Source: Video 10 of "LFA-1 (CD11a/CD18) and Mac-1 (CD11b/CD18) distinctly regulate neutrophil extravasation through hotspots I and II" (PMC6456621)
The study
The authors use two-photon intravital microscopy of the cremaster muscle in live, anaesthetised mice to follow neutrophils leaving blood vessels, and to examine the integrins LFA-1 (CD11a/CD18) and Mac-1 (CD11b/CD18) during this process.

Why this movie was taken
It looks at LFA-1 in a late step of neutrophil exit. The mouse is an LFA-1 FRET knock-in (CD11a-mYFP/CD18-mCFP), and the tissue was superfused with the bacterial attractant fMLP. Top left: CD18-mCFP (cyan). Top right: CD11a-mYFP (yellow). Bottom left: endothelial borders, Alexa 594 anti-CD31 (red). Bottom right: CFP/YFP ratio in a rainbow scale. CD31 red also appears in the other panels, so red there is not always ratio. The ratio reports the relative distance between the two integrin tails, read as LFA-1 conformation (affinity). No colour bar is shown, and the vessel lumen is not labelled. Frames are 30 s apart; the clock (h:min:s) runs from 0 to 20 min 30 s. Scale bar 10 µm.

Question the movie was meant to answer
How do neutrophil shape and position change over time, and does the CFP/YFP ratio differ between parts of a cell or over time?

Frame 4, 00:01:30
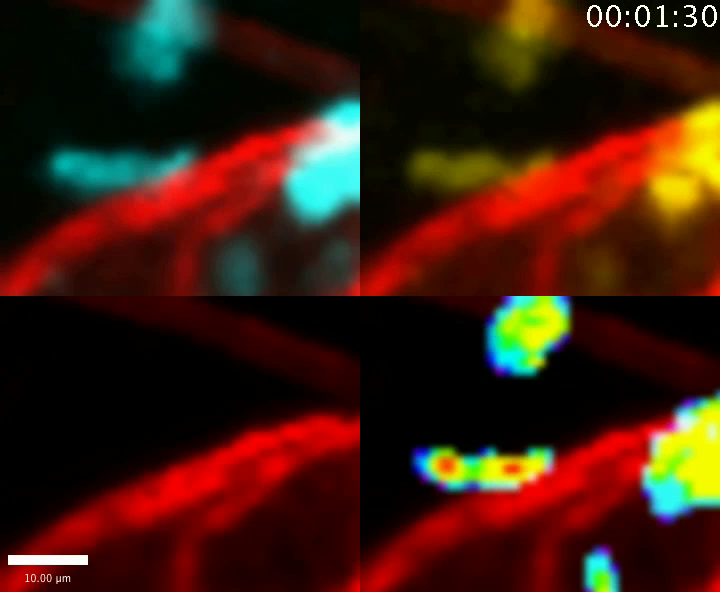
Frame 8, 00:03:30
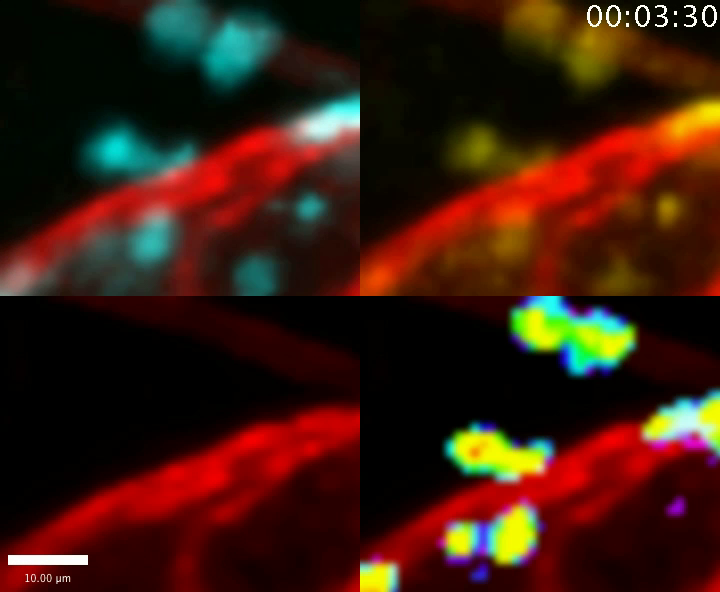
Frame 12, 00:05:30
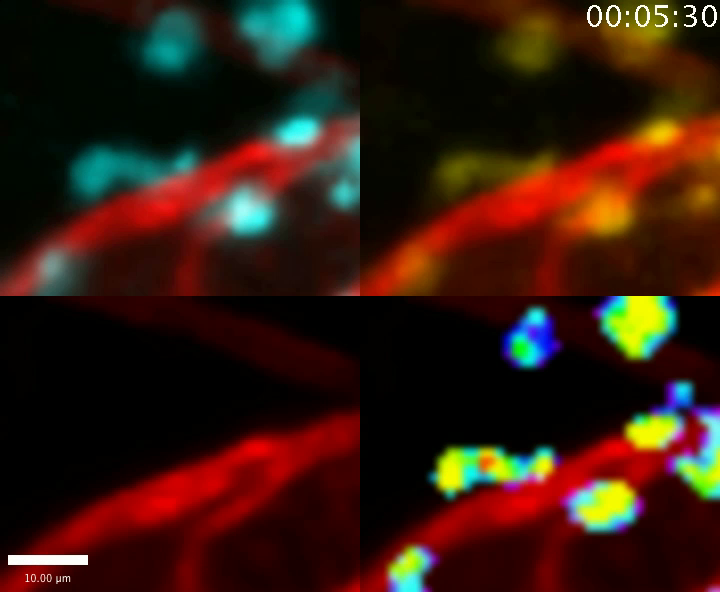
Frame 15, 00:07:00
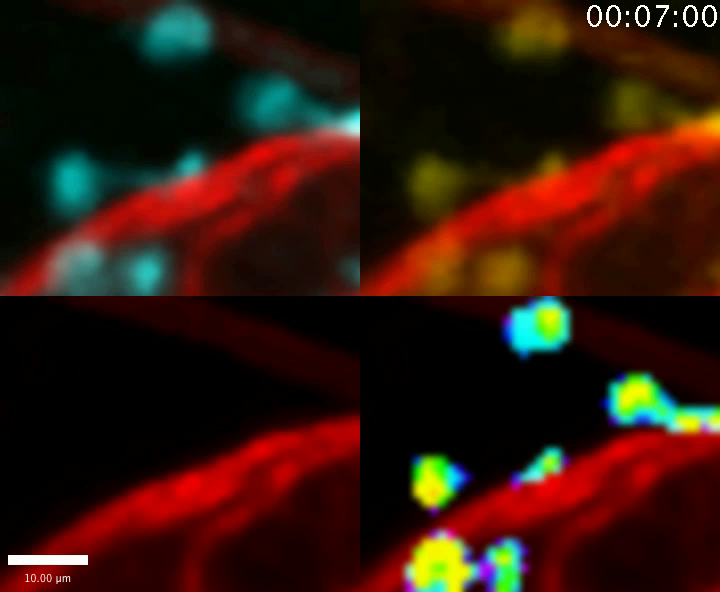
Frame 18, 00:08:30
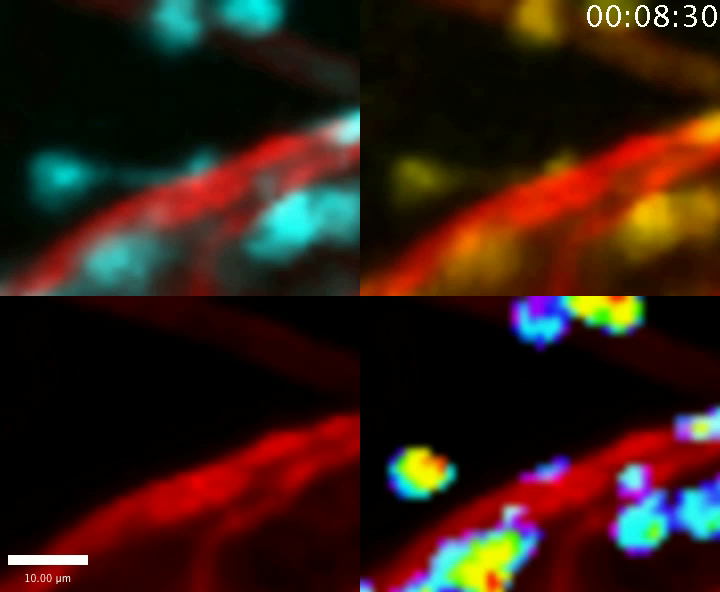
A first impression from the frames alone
The body repeatedly leaves and is drawn back to one anchor. Seen: the cell stretches to about 18 µm and collapses to about 9 µm by 2:30, stretches to about 24 µm at 9:00 and shortens to about 14 µm by 10:00, then slides back a little from 13:30 to 16:00. The rear stays put throughout, and no recoil is seen after the bridge is lost. The 9:30 frame shows content moving toward the wall before the front withdraws. Inferred: front grip and rear adhesion compete, and the front loses more than once; actomyosin contraction, elastic tether force or active withdrawal from a barrier could each drive the return.

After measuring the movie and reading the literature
An exiting neutrophil twice returns to its anchor
One neutrophil that has left a blood vessel but is still tied to it by its rear twice shortens back toward the vessel wall, and the second time its contents spread wallward along the tie before the front lets go, after which it sets out in a new direction and moves away.

The observation holds for one cell in one movie; its cause is untested, and no other movie opened shows the same return to a fixed point.

A neutrophil already outside the venule, its rear held as a bright spot on the outer wall, does not leave in one run. It extends to 16.6 µm from that anchor by 1:30 and is back at 8.6 µm at 2:30. It reaches 21.9 µm at 9:00 and is back at 11.6 µm at 10:00. A slower slide of 3.7 µm follows between 13:30 and 16:00. Both fluorescent channels and three thresholds agree, and distances are measured from the anchor. The two large returns run mostly along the tether: 8.7 and 10.9 µm toward the anchor, 0.9 and 2.4 µm sideways.

In one of these two returns the order can be seen. Between 9:00 and 9:30 the near side of the body went from 15.1 to 7.4 µm from the anchor while the front went only from 20.9 to 19.8 µm. Material spread into the bridge before the front withdrew, which fits an active reversal better than recoil. Three things count against a strong claim. The brightest point stayed at the front in that frame. Summed fluorescence rose by 30% and then fell, so material from another depth or cell cannot be excluded. And only one intermediate frame exists. In the first return the order could not be measured. Competition between front grip and rear adhesion, contraction and polarity change are all inferred.

The anchor is fixed only approximately: about 2 µm of its motion is not explained by tissue drift. The last slide may still be tethered, since a faint tail remains to about 15:30.

Of three testable movies, none shows return to a fixed anchor. In the Mac-1 movie one cell reverses toward its rear, rounds up and re-extends, but its body ends about 6.6 µm beyond the earlier tail tip. Video 12 is ambiguous, and in Video 5 a long-tethered cell detaches without full collapse.

The source says cell length 'repeatedly became longer' until release, which implies cycles. Fig. 5a shows the 9:30 frame under an outward arrow, though shortening has begun. The nearest paper opened, PMC13694715, already counts repeated probing and retraction of the cell body at the pericyte layer. What is left as new is the order of events in one return. The authors' 2012 paper could not be opened, and Figs 1-4 were not viewed.

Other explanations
1. Rear contraction pulling the body back when front grip fails (about 27%). For: motion toward the anchor. Against: the body first lengthened wallward in 1 of 2 returns. Contraction may drive the 9:30-10:00 step.
2. Tilt or movement in depth (about 11%). Stacks were 25-30 µm at 1 µm steps but the projection used is not stated. For: summed CFP and area change between frames. Against: tilt does not readily move the near edge 8 µm with the far edge nearly still.
3. Passive elastic recoil (about 8%). Against: the neck is dimmest at 9:00 and material enters it while the front stays out; 30 s sampling cannot exclude it for the last step, or for the first return.
4. Identity swap or a second cell adding material (about 4%). The neighbour above is seen separately at both collapses, but the 30% rise in summed CFP at 9:30 is not explained by this cell alone.
5. Drift or display artefact: not supported; both channels agree and distances are anchor-relative.

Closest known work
Nearest: PMC13694715 (opened by passages). In mouse cremaster, oscillation at the pericyte layer, 'a repetitive probing and retracting of the neutrophil cell body', is counted in wild type and is raised in Gpr84 knockouts. Same: repeated protrusion and return before exit completes. Differs: there the leading edge retracts into the sub-endothelial space; here a body already outside returns along its tether. Left as new: the order of events in one return of one cell.
PMC10431918 (opened by passages): delayed uropod detachment and elongation; no return in the passages read.
PMC9672103 (opened): no matching words.
PMC3808352 (not opened, listed): filamin-A and RhoA in uropod retraction.
Hyun 2012, J Exp Med, the authors' own earlier paper on uropod elongation, could not be opened and may already describe oscillation.

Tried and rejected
Direct and chained CD31 registration disagreed along the sloping wall; replaced by a landmark patch and anchor-relative distances. Summed CFP as a test of tilt was not decisive and partly counts against the reading. Video 11 was first counted as a repeat: long axis 12.8-13.6 µm at frames 4-5, 8.1-9.6 at frames 11 and 14-22, 14.5 at frame 25; but the body centre went from (211,205) to (308,150) px, beyond the earlier tail tip near (260,173), with 1 px drift, so it is a reversal and not a return to a fixed anchor; frames 6-10 merged with the vessel. Video 12 at 14:00-14:30 may be two cells or a fragment. Video 5 was judged by eye only. An apparent 1 µm anchor shift during the second collapse is near error. The CFP/YFP ratio during returns was not measured.

